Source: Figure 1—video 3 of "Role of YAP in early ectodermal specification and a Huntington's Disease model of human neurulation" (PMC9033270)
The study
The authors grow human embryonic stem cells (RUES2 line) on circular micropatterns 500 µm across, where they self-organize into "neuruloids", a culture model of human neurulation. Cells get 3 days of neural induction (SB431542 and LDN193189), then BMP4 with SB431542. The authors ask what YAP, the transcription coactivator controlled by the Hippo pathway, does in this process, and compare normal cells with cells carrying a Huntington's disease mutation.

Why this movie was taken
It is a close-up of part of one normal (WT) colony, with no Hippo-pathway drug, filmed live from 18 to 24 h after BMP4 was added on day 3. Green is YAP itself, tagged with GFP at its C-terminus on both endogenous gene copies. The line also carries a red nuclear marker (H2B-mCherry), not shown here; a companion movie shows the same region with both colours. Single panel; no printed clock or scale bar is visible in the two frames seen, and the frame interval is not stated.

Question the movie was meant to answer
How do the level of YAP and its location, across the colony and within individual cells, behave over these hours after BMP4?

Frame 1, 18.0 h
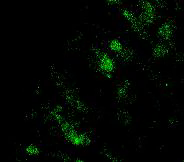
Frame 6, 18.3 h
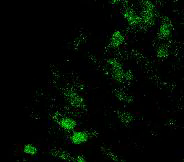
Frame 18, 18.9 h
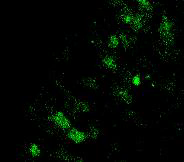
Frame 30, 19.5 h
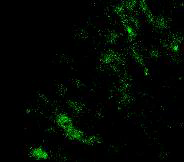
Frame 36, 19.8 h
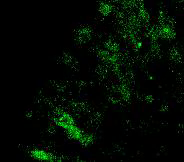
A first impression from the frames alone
The YAP-high zone starts inside the colony and spreads outward to the edge. Seen: at 18.0 h strong YAP sits in scattered cells set back from the edge, while most outermost cells are dim. By 23.7-24.0 h the outermost cells are strongly YAP-positive and deep tissue is still comparatively dim. The earlier notes measured about a fourfold rise overall and about ninefold in the outermost 12 µm, with H2B brightness down about a tenth. Known: BMP access and low crowding would both favour the outermost cells from the start. Inference: the edge may lag because it has a different tension, density or fate schedule, or because YAP-high cells move outward. The background describes no such order in time.

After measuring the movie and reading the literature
Colony rim gains YAP late, without a proven wave
In one normal colony the weak early YAP signal is highest a few cells inside the edge, and after about 18 hours extra YAP builds up mostly in the outer 30 micrometres, so the peak ends nearer the rim, but a travelling zone or migrating cells were not shown.

What could not be tested comes first. There is one normal colony, no unstimulated time course, no z-stack, and cells were not tracked. Cause is therefore inferred.

The clip is a 1:1 crop of the quadrant in Figure 1-video 1, with 21 real images. Five of five matched images place it at 14-24 h after BMP4 by that movie's clock, not 18-24 h.

With nuclei masked by H2B, YAP at 14-15 h is lowest at the rim and highest 24-36 um inside; by 23-24 h the outer 24 um are brightest. In the quadrant the peak sits at 40-50 um to 13.5 h, at 30-40 um to 19.5 h, then at 10-30 um. From 14-16 to 20-22 h the rim-to-inner ratio rises 0.39 log2 units (0.11-0.78), but from 8-13.5 h the change spans zero. Steady H2B argues against fading. The rim is patchy: 3 of 8 sectors were rim-high at the start of the clip and 7 of 8 rose, one barely.

Where is YAP gained? Up to 16 h the gain is flat with depth (6 of 12 sectors favour the rim), and to 19.5 h the bias is not significant. After that it is rim-biased in 11 of 12 and then 10 of 12 sectors. A weak inner-high background overtaken by late rim gain describes this, and fits slightly better than a moving profile (error 392 against 581), though the gain changes shape and a delayed rim programme or ordered spread remains possible. The paper's endpoint profiles agree: without BMP4 nuclear YAP falls toward the edge, with it the peak lies near the edge.

Mass migration is unlikely: tissue moves only 2-6 um outward in 10 h. The edge retracts about 9 um, mostly before 16 h, and one dim outer nucleus is left outside while its neighbour brightens, so loss of dim outer cells may contribute. The paper's z-series shows rim YAP varying with height, so the plane matters.

In the other colonies, the HD peak is at the rim by 8-13.5 h and its late gain is also rim-biased; TRULI shows neither. That is 2 of 3 colonies, one per condition, too few to link the delay to Hippo signalling.

The source reports the edge upregulation and plots the 24 h endpoint. The nearest other opened paper shows BMP signalling sharpening to the rim by loss at the centre. What is left as new is small: in one normal colony, rim bias in YAP gain appears late and patchily.

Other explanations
Delayed rim programme or outward-travelling activation (about 20%). For: rim bias appears only late, and the translations are ordered. Against: addition fits at least as well.

Loss and retraction of a dim outer layer (about 15%, may contribute). For: mean edge radius falls 254 to 245 um in WT, mostly before 16 h, against about 2 um in HD and TRULI; a blurred YAP-dim nucleus lies outside the rim as the next becomes the edge cell (1 example). Against: the peak also moves outward in fixed coordinates, and the edge is nearly still after 16 h.

Outward migration of YAP-high cells (about 5%). Tissue flow over 10 h is +2 um (5-30 um deep) and +6 um (30-60 um deep) relative to deep tissue; a synthetic expansion was recovered. The 6 um is outward and counts somewhat in its favour. Cells were not tracked.

Focus, display or debris (about 5%). H2B is steady and the shift precedes the late fragments, but the paper's D4 z-series shows YAP at the rim varying with height, so out-of-plane cells remain possible.

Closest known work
Nearest: PMC9033270 (opened, the source): same rim upregulation and endpoint profiles with and without BMP4; what is left is the late, patchy onset of rim bias in one WT colony and the 14-24 h timing of the clip. PMC5769627 (opened): pSMAD1 in BMP4-treated pluripotent colonies sharpens to the rim within 24 h by loss at the centre; same rim bias, different readout, and there the centre falls. Not opened, abstracts only: PMC8767199 and PMC7486942 (live YAP in mouse embryos and cell lines), PMC6822778 and PMC9354750 (micropatterns). The search is limited to titles and abstracts.

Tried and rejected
My first version said rim-biased gain starts about 16 h; the bootstrap does not support that before 17-19.5 h, so it is now 'after about 18 h'. It also said HD shows no later change; the ratio does not change, but its late gain is rim-biased. Free-radius circle fits were unstable and one mask filled background; the radius was fixed at 250 um (0.92 um/px, nominal). The HD detail clip is rim-high from 10 h (ratio 1.2-1.4), unlike the wider HD quadrant, showing how far a sector can mislead; not counted separately.

